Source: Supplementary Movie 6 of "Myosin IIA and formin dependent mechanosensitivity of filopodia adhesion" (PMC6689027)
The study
The authors study filopodia, thin actin-filled cell protrusions, induced by overexpressing myosin X in cultured cells. They ask what part myosin II filaments and forces play in how filopodia behave on and attach to a fibronectin-coated surface.

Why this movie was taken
Cos-7 cells (monkey, fibroblast-like) normally lack myosin IIA, so it can be added back with a label. This live cell, on fibronectin-coated glass, expresses mApple-myosin X (red, a marker of filopodia tips), myosin IIA heavy chain with GFP at the head end (green; single bipolar filaments can appear as pairs of dots) and mTagBFP-Lifeact (blue, actin). No drug is mentioned. Single panel, part of one cell, structured illumination microscopy. The printed clock runs from 00:00 to 04:01, read as min:s (about 240 s observation); 143 frames, so roughly 1.7 s apart if evenly spaced. Scale bar 5 µm.

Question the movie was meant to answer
Where are myosin IIA filaments relative to individual filopodia, and how does each filopodium behave and how long does it last during the recording?

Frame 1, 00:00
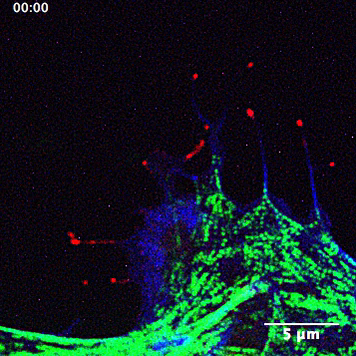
Each filopodium here is a finger of membrane around a bundle of parallel actin filaments, with barbed ends at the tip. Myosin X walks toward those ends and gathers there, where it can bind integrins and so link the bundle to fibronectin. Actin assembles at the tip while the shaft is drawn rearward at the base. Myosin IIA works differently: its bipolar filaments slide antiparallel actin and build tension in the cortex and stress fibres. The experiment asks whether a filopodium with IIA filaments at its root, and so probably under pull, behaves and lasts differently from one without.

At the start this edge offers both situations. Two long, straight filopodia, about 5.5–6.5 µm, carry myosin X at their tips and rise where IIA puncta converge on the actin shaft. A concave IIA–actin arc, with a thin actin veil beyond it, links the two roots and suggests tension. One of the pair bears a short side branch, also tipped with myosin X. Beside them, IIA runs up the stalk of a forked protrusion; a myosin X spot lies just past one prong and another over 2 µm past the other, probably their tips where Lifeact is too dim to see. On the other flank, filopodia leave a broad, actin-rich, lamellipodium-like zone with little IIA, one with myosin X strung along its shaft. Deeper in, IIA filaments form aligned stacks and thick actin bundles. Adhesion and force are not measured directly.

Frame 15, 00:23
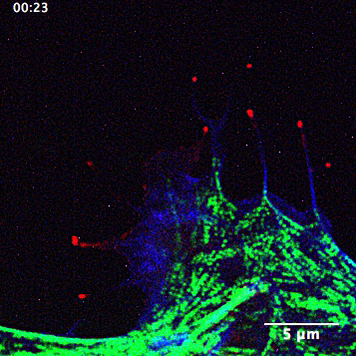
The edge is already behaving in two ways. Where IIA converges on the roots, both long filopodia hold their lengths, and their myosin X tips shift by only about 0.1 µm or less in 23 s, as expected if tip adhesions balance rearward pull, though neither is measured. The myosin X spots of the forked, IIA-stalked protrusion and of the side branch draw in by only about 0.1–0.3 µm.

The IIA-poor flank is remodelling. A myosin X spot travels about 2 µm outward within 11 s, leaving one distal spot. At about 0.2 µm/s this fits motor transport along an existing bundle, which runs near 0.24 µm/s in other cells at room temperature, rather than filopodial growth, which is about 0.05 µm/s there (PMC5651867). That tip then drifts sideways, so it is probably weakly attached. A short myosin X streak appears by 00:03 and moves back toward the margin, probably a loose filopodium retracting or folding. Farther along, an actin sheet fills a gap as nearby myosin X clusters disperse. Yet the long filopodium here keeps its tip while its shaft bends, so low IIA does not mean immediate loss.

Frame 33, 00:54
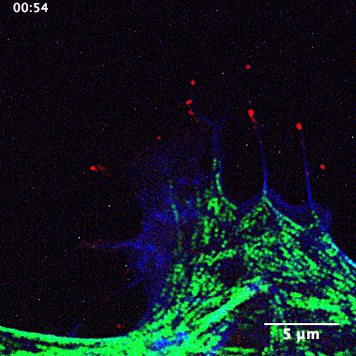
The two sides now diverge. On the IIA-poor flank, the long filopodium loses its bright myosin X tip cluster between about 00:28 and 00:44, leaving a faint trail along the distal shaft, while its proximal actin bundle persists. The tip complex probably disassembles or is swept rearward, or lifts out of focus, so adhesion loss is plausible but not shown. A neighbouring tip smears and vanishes by about 00:44. This qualifies the earlier note: that filopodium kept its tip only briefly.

New protrusion continues there. A myosin X spot appears beside the actin sheet at 00:34, moves out ahead of a short actin spike, then swings toward the basal arc at about 0.2 µm/s, suggesting a young filopodium without firm anchorage. Farther up, myosin X clusters gather along the advancing sheet edge, and others move about 2 µm outward beside the branched protrusion.

The two IIA-rooted filopodia keep their tips within about 0.2 µm, although one shaft base shifts sideways, consistent with IIA-linked stability but not proving cause.

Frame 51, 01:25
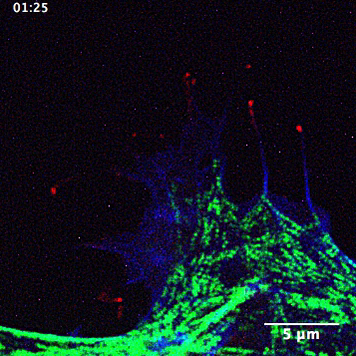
The contrast holds, but a filopodium rooted at IIA is not frozen. The one on the IIA peak steps forward about 0.6 µm within roughly 3 s near 01:13, its myosin X splitting into a leading spot and a trailing streak, as if the tip slips and forms a new contact. The IIA puncta on its shaft base have been fading since the start, to about half their initial share of the IIA signal, so weakening pull is one possible reason. Its neighbour's tip moves little more than 0.1 µm, but the myosin X spot of that neighbour's side branch vanishes within a frame at about 01:07, through lift-off, loss of focus or disassembly.

Beside the forked protrusion a new filopodium forms: myosin X runs a further 1.9 µm outward at about 0.25 µm/s, parks from about 01:01 near the prong's steady tip, and Lifeact begins to rise along its track.

The rest of the IIA-poor flank turns over faster. One tip cluster dims, then from about 01:09 to 01:19 runs nearly 2 µm outward before swinging sideways, so it is probably poorly anchored. Another appears near 00:59, comes to rest against the advancing actin sheet and fades by 01:25. The sheet now fills the space beside the forked protrusion's stalk and surrounds the older filopodium's base; that shaft persists without its tip cluster, so myosin X loss did not cause prompt retraction. IIA barely follows into the new sheet.

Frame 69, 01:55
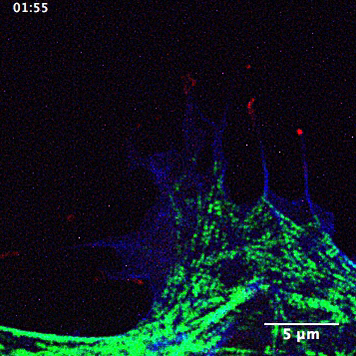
The IIA-poor flank now shifts from spreading toward consolidating into bundles, while the IIA-rooted pair stays put. A gap opens in the sheet beside the forked protrusion's stalk, and the new filopodium stands out as a straight actin shaft beneath its parked myosin X. Lifeact along it roughly doubles over this interval, so its actin core becomes visible tens of seconds after the myosin X arrived, as its own myosin X cluster dims and scatters. A few IIA puncta now lie at the base of this shaft, where none was evident at 01:25, but whether they pull on it or merely enter sparser actin is unclear.

Among the flank's other filopodia, one myosin X spot runs about 1.6 µm toward the sheet by 01:30, roughly 0.3 µm/s, then parks and smears at the margin beside a lengthening actin spike, suggesting a loose filopodium folding back. The far tip swings over 1 µm, is absent at 01:35, then returns and fades; it is probably unattached and leaving focus, so disappearance need not mean disassembly.

Both IIA-rooted shafts persist: one tip shifts rearward only about 0.2 µm; the other's myosin X spreads into a hook without clear shortening, perhaps as its tip contact reorganises.

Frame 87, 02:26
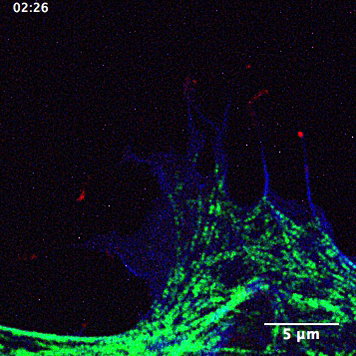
The IIA-rooted pair now splits in behaviour: both keep their shafts, but only one keeps a compact, still tip. In the filopodium on the IIA peak, the myosin X hook opens at about 02:00, its leading spot reaching about 1.7 µm obliquely beyond the bend within 5 s. It then stays put and dims as the bend behind it holds position. Elsewhere myosin X starts a second elongation in a new direction from a former tip contact (PMC5651867), but swinging of a free distal segment would look similar. The IIA puncta that sat on this shaft's base have dwindled to less than a fifth of their initial share, whereas the neighbour's root region keeps its share of IIA and its bright tip moves back only about 0.2 µm.

The IIA-poor flank still reorganises. The lower actin spike disappears between about 02:05 and 02:16, leaving a smooth, actin-edged sheet margin; it probably folded into the sheet rather than simply depolymerising. A myosin X spot below moves about 1.4 µm toward the basal arc, then stops. The far tip reappears near 02:06 close to where it was last seen, sweeps over 2 µm within 4 s, then returns and settles by 02:19. That sweep is faster than the myosin X runs seen here, so the whole tip was probably swinging free before it anchored, and its absence was loss of focus rather than disassembly.

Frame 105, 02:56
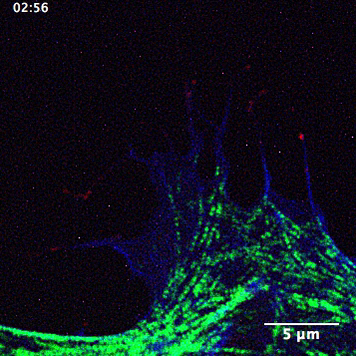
The unanchored end of the IIA-poor flank extends again while the sheet behind it draws in. The myosin X spot that had settled by 02:21 gives rise, by 02:31, to a second spot about 1.4 µm farther out. Myosin X then spreads into a streak between them, and by 02:46 a faint trail joins their bend to the sheet's corner. This was probably one filopodium whose Lifeact was too dim to see. The bend moves little, so it may be a contact point carrying a freer distal segment, which partly supports the anchoring suggested earlier.

Below it, the sheet's margin recedes and its lower horn tapers into a sharper actin spike with a myosin X streak in line. This resembles membrane withdrawing around a bundled, tethered core. IIA puncta line a rib farther in, but whether they drive the withdrawal is unclear.

The IIA-rooted pair keep their shafts, and both now creep toward the cell. One compact tip slips rearward about 0.2 µm; the other's bend begins to move back by a similar amount while its distal myosin X breaks up and dims, from dispersal, defocus or bleaching. IIA puncta on the forked protrusion's stalk also slide rearward, so the tips may be following a shared inward flow of the actin they are tied to.

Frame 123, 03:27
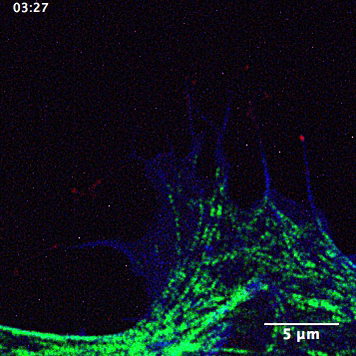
The IIA-poor flank continues to withdraw around its actin bundles, though slowly. The sheet's lower margin recedes by only about 0.3–0.5 µm, turning the horn into a narrower, curved actin spike. A myosin X spot ahead of it stays nearly still, as expected if the bundle is held near its end while membrane draws back, though adhesion is unmeasured. Another spot appears about 3 µm beyond by 03:17, perhaps on a dim distal segment. A few faint IIA puncta now lie in the sheet behind this margin, but their timing cannot show that they drive its retreat.

The bent filopodium above shortens distally by about 0.6 µm, while myosin X spreads onto the limb leading to the sheet. Its bend remains near its former place, so retraction or rearward drift toward a contact there is plausible. A short actin spike on the upper margin stands out by 03:17 with faint myosin X at its end, so new filopodia still form as the sheet retreats.

Both IIA-rooted shafts persist. The compact tip shifts by only about 0.1 µm; the other's bend slips back a further 0.3 µm and its distal myosin X fades without prompt shaft loss. The myosin X spots beyond the forked protrusion's prongs still hold their places.

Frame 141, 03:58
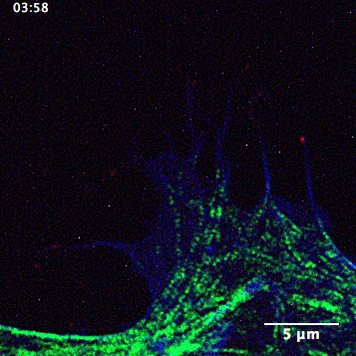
The IIA-poor flank ends the interval by pulling in its loose distal ends. The bent filopodium keeps its outer myosin X spot until about 03:37; by 03:47 that spot and the bend are gone, and myosin X has gathered nearly 3 µm closer to the sheet's corner. If this is the same tip, it came back at roughly 0.3 µm/s, probably through contact release followed by retraction or folding, although loss of focus could hide a remnant. The bend was therefore at most a temporary anchor.

Beyond the lower actin spike, the far myosin X spot moves inward about 1.4 µm, while the spot just ahead of the spike hardly moves. The sheet margin still creeps back in places, by up to about 0.4 µm. Not everything retracts: the filopodium that formed beside the forked protrusion keeps its shaft, and by about 03:56 a faint myosin X spot lies roughly 1 µm beyond its end, perhaps a renewed extension.

Both IIA-rooted shafts have now lasted almost four minutes, and the compact tip shifts only about 0.1 µm. The spots beyond the forked protrusion's prongs are just as steady. However, the neighbour's myosin X remains scattered and faint, and some IIA-poor shafts also persist, so root IIA accompanies stability without guaranteeing or being required for it.

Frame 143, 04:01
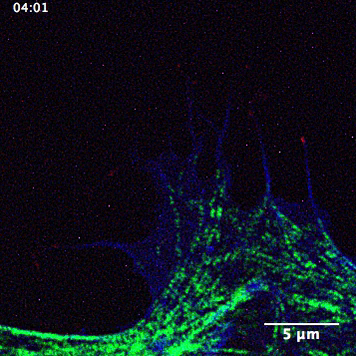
The system does not visibly change in these last 3 s: both IIA-rooted shafts, the IIA stacks behind them and the retracted sheet margin keep their arrangement, and the faint myosin X spots vary only as much as they flicker between frames.

Because both IIA-rooted filopodia were present at the start and remain at the end, their lifetimes are at least 4 minutes, with the true values unknown; the same holds for the forked, IIA-stalked protrusion. The compact myosin X tip has only crept rearward, as expected if a tip contact nearly balances pull from the root. Its neighbour, which lost most of the IIA on its shaft base, kept its shaft while its myosin X scattered, so shaft survival and a compact tip complex can separate.

On the IIA-poor flank, tips ran, swung and folded within tens of seconds, probably for lack of firm adhesion, though some shafts lasted. One filopodium born there parked before IIA was evident at its base and has kept its place for about 3 minutes. The pattern fits IIA filaments at the root favouring stable attachment, but neither force nor adhesion was measured and IIA was not perturbed here.

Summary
A filopodium balances actin assembly at its tip and adhesion through myosin X and integrins against rearward pull from its base, where myosin IIA filaments can act on the actin. Two long filopodia rooted at IIA puncta, and a forked protrusion with IIA along its stalk, kept their shafts throughout, 00:00–04:01. One rooted filopodium kept a compact myosin X tip that crept rearward about 1.1–1.2 µm, roughly 5 nm/s, though its side branch lost its myosin X spot at about 01:07. The other stepped forward 0.6 µm near 01:13, then bent and extended obliquely at about 02:00 before its myosin X scattered. On the IIA-poor flank, tips ran or swung at about 0.2–0.3 µm/s or faster, and one long filopodium lost its tip cluster at 00:28–00:44. An actin sheet spread until about 01:25, opened beside the forked stalk by 01:55, and slowly withdrew, leaving a curved actin spike. A new filopodium formed there: myosin X parked from about 01:01 and a visible actin core followed by 01:55. A bent filopodium folded or retracted between 03:37 and 03:47. IIA puncta on the forked stalk and at one root slid rearward by about 0.8–0.9 µm. All three labels dimmed, so late myosin X loss may partly be bleaching.

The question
Partly answered. IIA puncta lie at the roots of both long filopodia and along the forked protrusion's stalk, not along the distal shafts, as in another SIM study that found no IIA inside filopodia (PMC6345628). These shafts last at least 241 s, with start and end unseen; one compact tip and the probable prong tips stay nearly still. Filopodia on the IIA-poor flank mostly lose or move their tips within tens of seconds, though one formed and parked there for about 3 minutes, and defocus and dim shafts make exact lifetimes uncertain. IIA at the root therefore accompanies longer, steadier attachment. A few filopodia in one unperturbed cell, with neither force nor adhesion measured, cannot show that IIA causes it. In U2-OS cells, inhibiting myosin II did not lower integrin activation at filopodia tips (PMC8456781), so any effect of IIA may lie in loading or maturing the contact.

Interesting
1. The compact tip creeps rearward at about the same few nm/s as the IIA puncta on the forked stalk and at its own root, while its shaft stays straight. Its contact may slip slowly as the actin is drawn in. The match is clear, its cause uncertain. Imaging integrin or talin with actin speckles, and inhibiting myosin II locally, would test it.

2. IIA at a root can change. Puncta on the shaft base of the filopodium on the IIA peak fade to half their share of the signal by its step at 01:13 and below a fifth by 02:10, while the steady neighbour's root region keeps its share. Conversely, IIA appears at the new filopodium's base by 01:55, after its tip had parked. Loss of root IIA may loosen a tip, and IIA may join a stable filopodium late. The intensity changes are fairly clear, the effects a guess from single cases. Recruiting or removing IIA optogenetically would test it.

3. The distal myosin X spots in line with the forked protrusion's prongs move at most about 0.1 µm after 00:54, even as visible actin recedes from one of them. They are probably anchored prong tips, or adherent remnants left behind. A brighter membrane label, integrin staining and photobleaching recovery would distinguish these.

